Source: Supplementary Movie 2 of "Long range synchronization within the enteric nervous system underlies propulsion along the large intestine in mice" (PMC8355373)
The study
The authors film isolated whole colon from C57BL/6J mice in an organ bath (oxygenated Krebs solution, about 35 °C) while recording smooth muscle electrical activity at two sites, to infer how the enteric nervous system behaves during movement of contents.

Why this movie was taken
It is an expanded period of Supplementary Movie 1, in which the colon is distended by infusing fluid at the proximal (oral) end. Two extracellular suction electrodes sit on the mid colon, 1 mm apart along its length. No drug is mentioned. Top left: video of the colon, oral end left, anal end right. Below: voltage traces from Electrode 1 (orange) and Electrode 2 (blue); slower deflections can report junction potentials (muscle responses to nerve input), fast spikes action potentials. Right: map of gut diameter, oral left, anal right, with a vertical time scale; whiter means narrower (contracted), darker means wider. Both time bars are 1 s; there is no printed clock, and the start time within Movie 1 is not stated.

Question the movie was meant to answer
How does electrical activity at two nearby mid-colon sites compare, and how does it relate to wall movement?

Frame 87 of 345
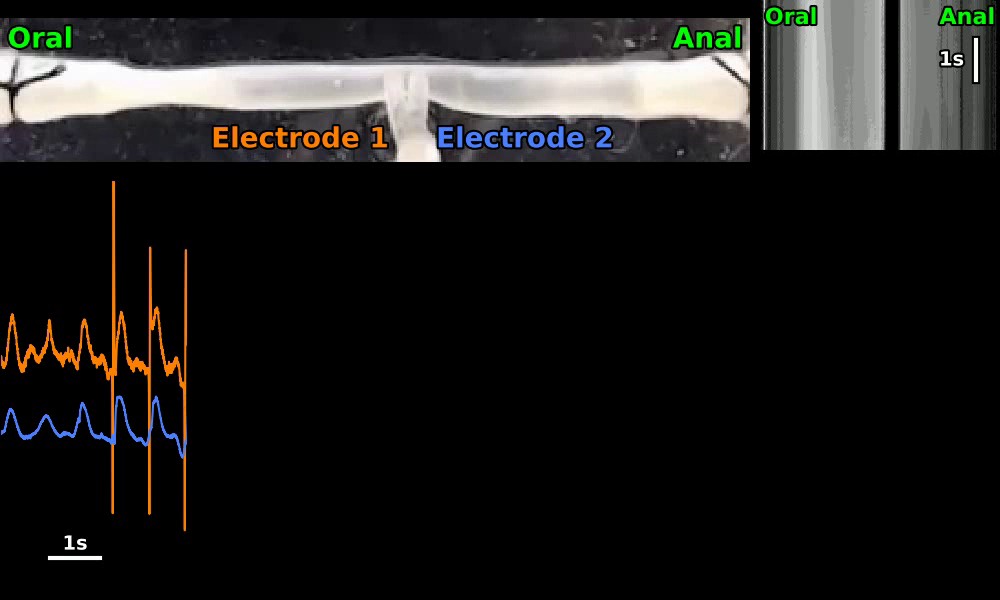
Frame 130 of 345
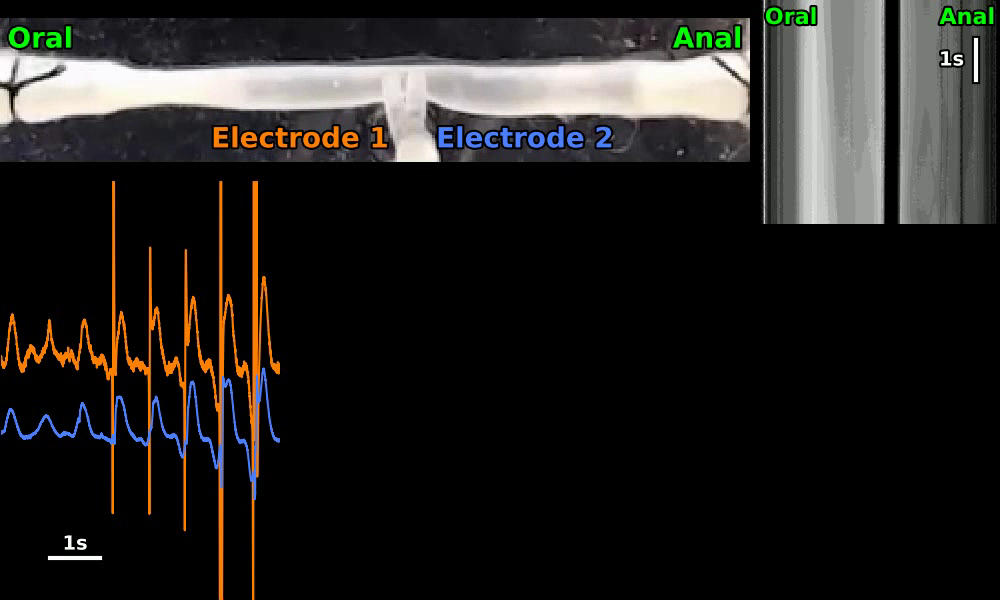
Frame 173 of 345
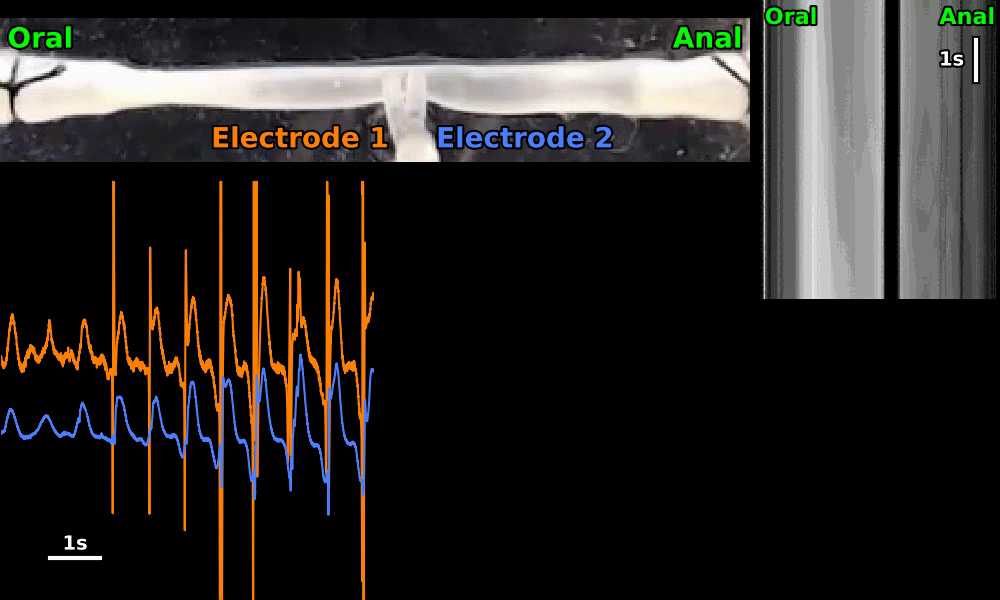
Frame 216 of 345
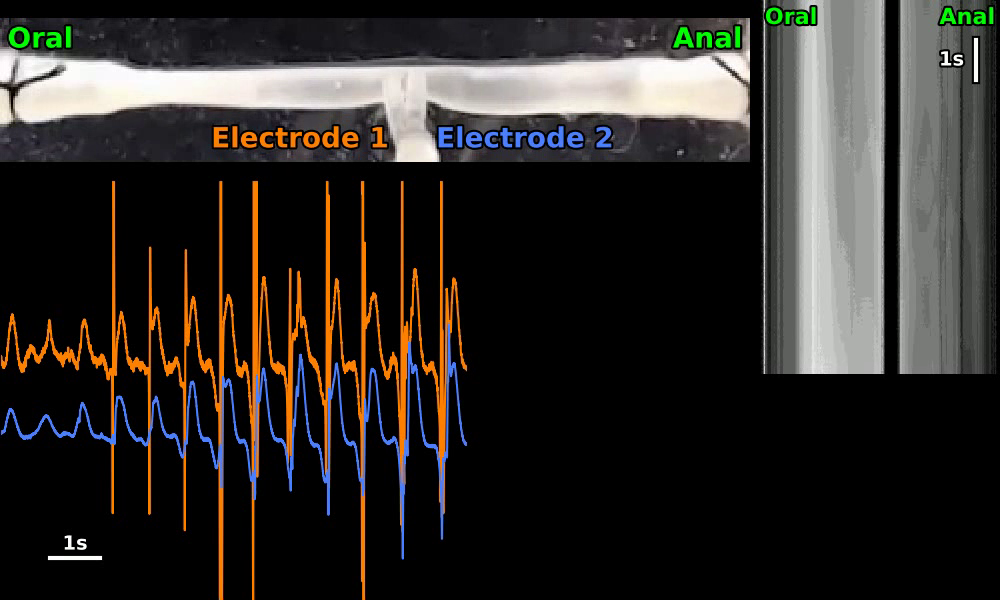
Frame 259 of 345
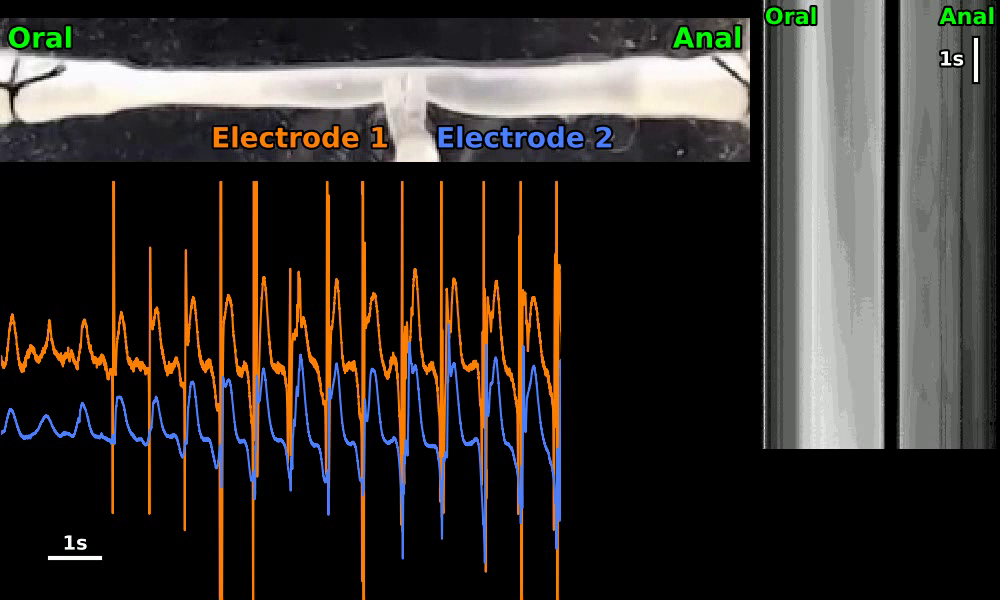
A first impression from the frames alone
Muscle fires rhythmic spikes for about 8 s before the wall beside it narrows. Seen: spikes start at Electrode 1 between frames 50 and 59 and recur in nearly every cycle. The wall just oral to the electrodes keeps almost its starting diameter until about frame 260-302. Established: colonic smooth muscle action potentials normally admit calcium and cause contraction. Inference: the myenteric network probably activates muscle well ahead of the contraction front, and force stays hidden because fluid pressure, concurrent inhibition or nearly isometric loading holds the wall open. A simple picture of pure inhibition ahead of the front would not predict this. Longitudinal muscle could also be the layer that is firing.

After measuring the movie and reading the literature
Colon muscle fires seconds before it narrows
In one filmed contraction of a fluid-filled mouse colon, mid-colon muscle fired rhythmic electrical spikes about 6 to 8 seconds before the wall just upstream visibly narrowed, as the authors already say of this recording.

What cannot be tested comes first: there is no force, pressure or drug in this recording, and the muscle under the electrodes is hidden by their holder. The timing can be checked; its cause cannot.

When fluid distends an isolated mouse colon, a contraction starts orally and travels anally. The first reader saw mid-colon muscle spike about 8 s before the wall beside it narrowed. In this 1 contraction that is right. The first large spike of the train comes at 2.09 s and spikes recur about every 0.7 s. The wall just oral to the holder keeps 95% of its diameter at frame 259 and 87% at the end. In Movie 1, the whole event, that wall reaches 5% of its narrowing 5.8 s after the train starts and 10% after 8.0 s; the anal side reaches 10% after 13.6 s.

Several measurements limit this. Narrowing is a ramp, and wall a few millimetres further oral begins only 1.2 s after the first spike, so a front is already approaching. Isolated large spikes occur earlier in Movie 1, and the anal wall dips a few seconds after one such group. The search for spike-locked twitches was inconclusive because a background patch also passed.

Spikes led narrowing at 4 of 4 scored sites in 3 movies, but Movie 1 is the same event; independent repeats are 3 sites in 2 movies, with leads from 0.6 to about 8 s. In Movie 5 some earlier distal spikes came with or after transient wall dips. A long lead is therefore not a constant.

The best explanation is that the enteric network rhythmically drives excitatory and inhibitory neurons together, and some mid-colon excitatory potentials reach threshold while inhibition, load and slow force build-up delay narrowing. The paper supports the neural part in other recordings; its action here is inferred. Longitudinal muscle is not excluded. Artefact is unlikely.

It is not new. The authors' Movie 1 description says EJPs 'often with action potentials' discharge 'about 15s before the contraction reaches the electrodes', the Results note mid-colon EJPs reaching threshold, and Fig. 1b plots them over the diameter map. The Discussion emphasises EJPs held below threshold, so early mid-colon spikes qualify its simplest wording without contradicting it. Only a local latency for each site is added, from single contractions.

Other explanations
1. Lead set by definition and hidden tissue (about 50% as a contributor). For: it runs from 1.2 s (x 280, 5%) through 5.8-8.0 s (x 340) to about 16 s (green line); the spot under the holder is unseen. Against: wall on both sides of the holder lags. Needed test: diameter at the recorded spot; cannot be run.
2. Force present but nearly isometric against fluid (about 35% as main). For: no convincing twitch. Against: anal wall at x 450-560 shows no clear distension in Movie 2; x 450 instead falls by up to 2.7 px. Needed test: force or pressure; cannot be run.
3. Slow summation of force over many spikes (about 35% as a contributor). For: the gradual ramp; the paper suggests 2 Hz may suffice for tetanus. Against: lead is only 0.6-1.6 s at Movie 3 Electrode 2, though spikes there are denser.
4. Longitudinal muscle firing (about 15%). For: serosal electrode. The displacement test is uninformative because a background patch passed.
5. Movement or pickup artefact (about 5%). Against: sharp biphasic spikes on the cycle, differing between electrodes, before local wall movement; no blocker was applied in this recording.
6. Myogenic origin (about 5%). Against: TTX activity is about 1 Hz with no 2 Hz peak, although the gap from 1.4 Hz is small.

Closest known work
Nearest: PMC8355373 (opened; source). Same event, same statement ('about 15s before'), and it plots it; it uses the front's arrival, I used local diameter. What is left as new is only the per-site latency, from 3 recordings.
PMC7418536 (opened by keyword): mouse CMC smooth muscle oscillations 'with or without action potentials' at 1.8 Hz, CMCs persisting in nicardipine; no wall-diameter latency in the passages read.
PMC9837477 (opened by keyword): guinea-pig colon with suction electrodes, diameter maps and manometry; topic is sympathetic inhibition; no such lead in the passages read.
PMC3796268 (opened, search terms gave no match; abstract only): intracellular and mechanical recording in nNOS knockout colon.
PMC6416298 (not opened; abstract): tonic nitrergic inhibition of proximal colon.

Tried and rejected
Spike-locked twitch or longitudinal shortening: background also passed, so not used. First displacement script failed on a library argument. Repeated frames as a timing fault: none. Movie 5 Electrode 1 lead: dropped, baseline window overlaps spikes. 'Every site leads': narrowed to 4 of 4 scored sites. 'Few or none fire when narrowest': applies to large Electrode 1 spikes only; Electrode 1 still has a smaller deflection near 57.6 s and Electrode 2 has large ones until 59.5 s. Contradiction of the inhibition model: withdrawn. Fig. 1 time bars in b and f look inconsistent with panel c; movie bars used (my reading).

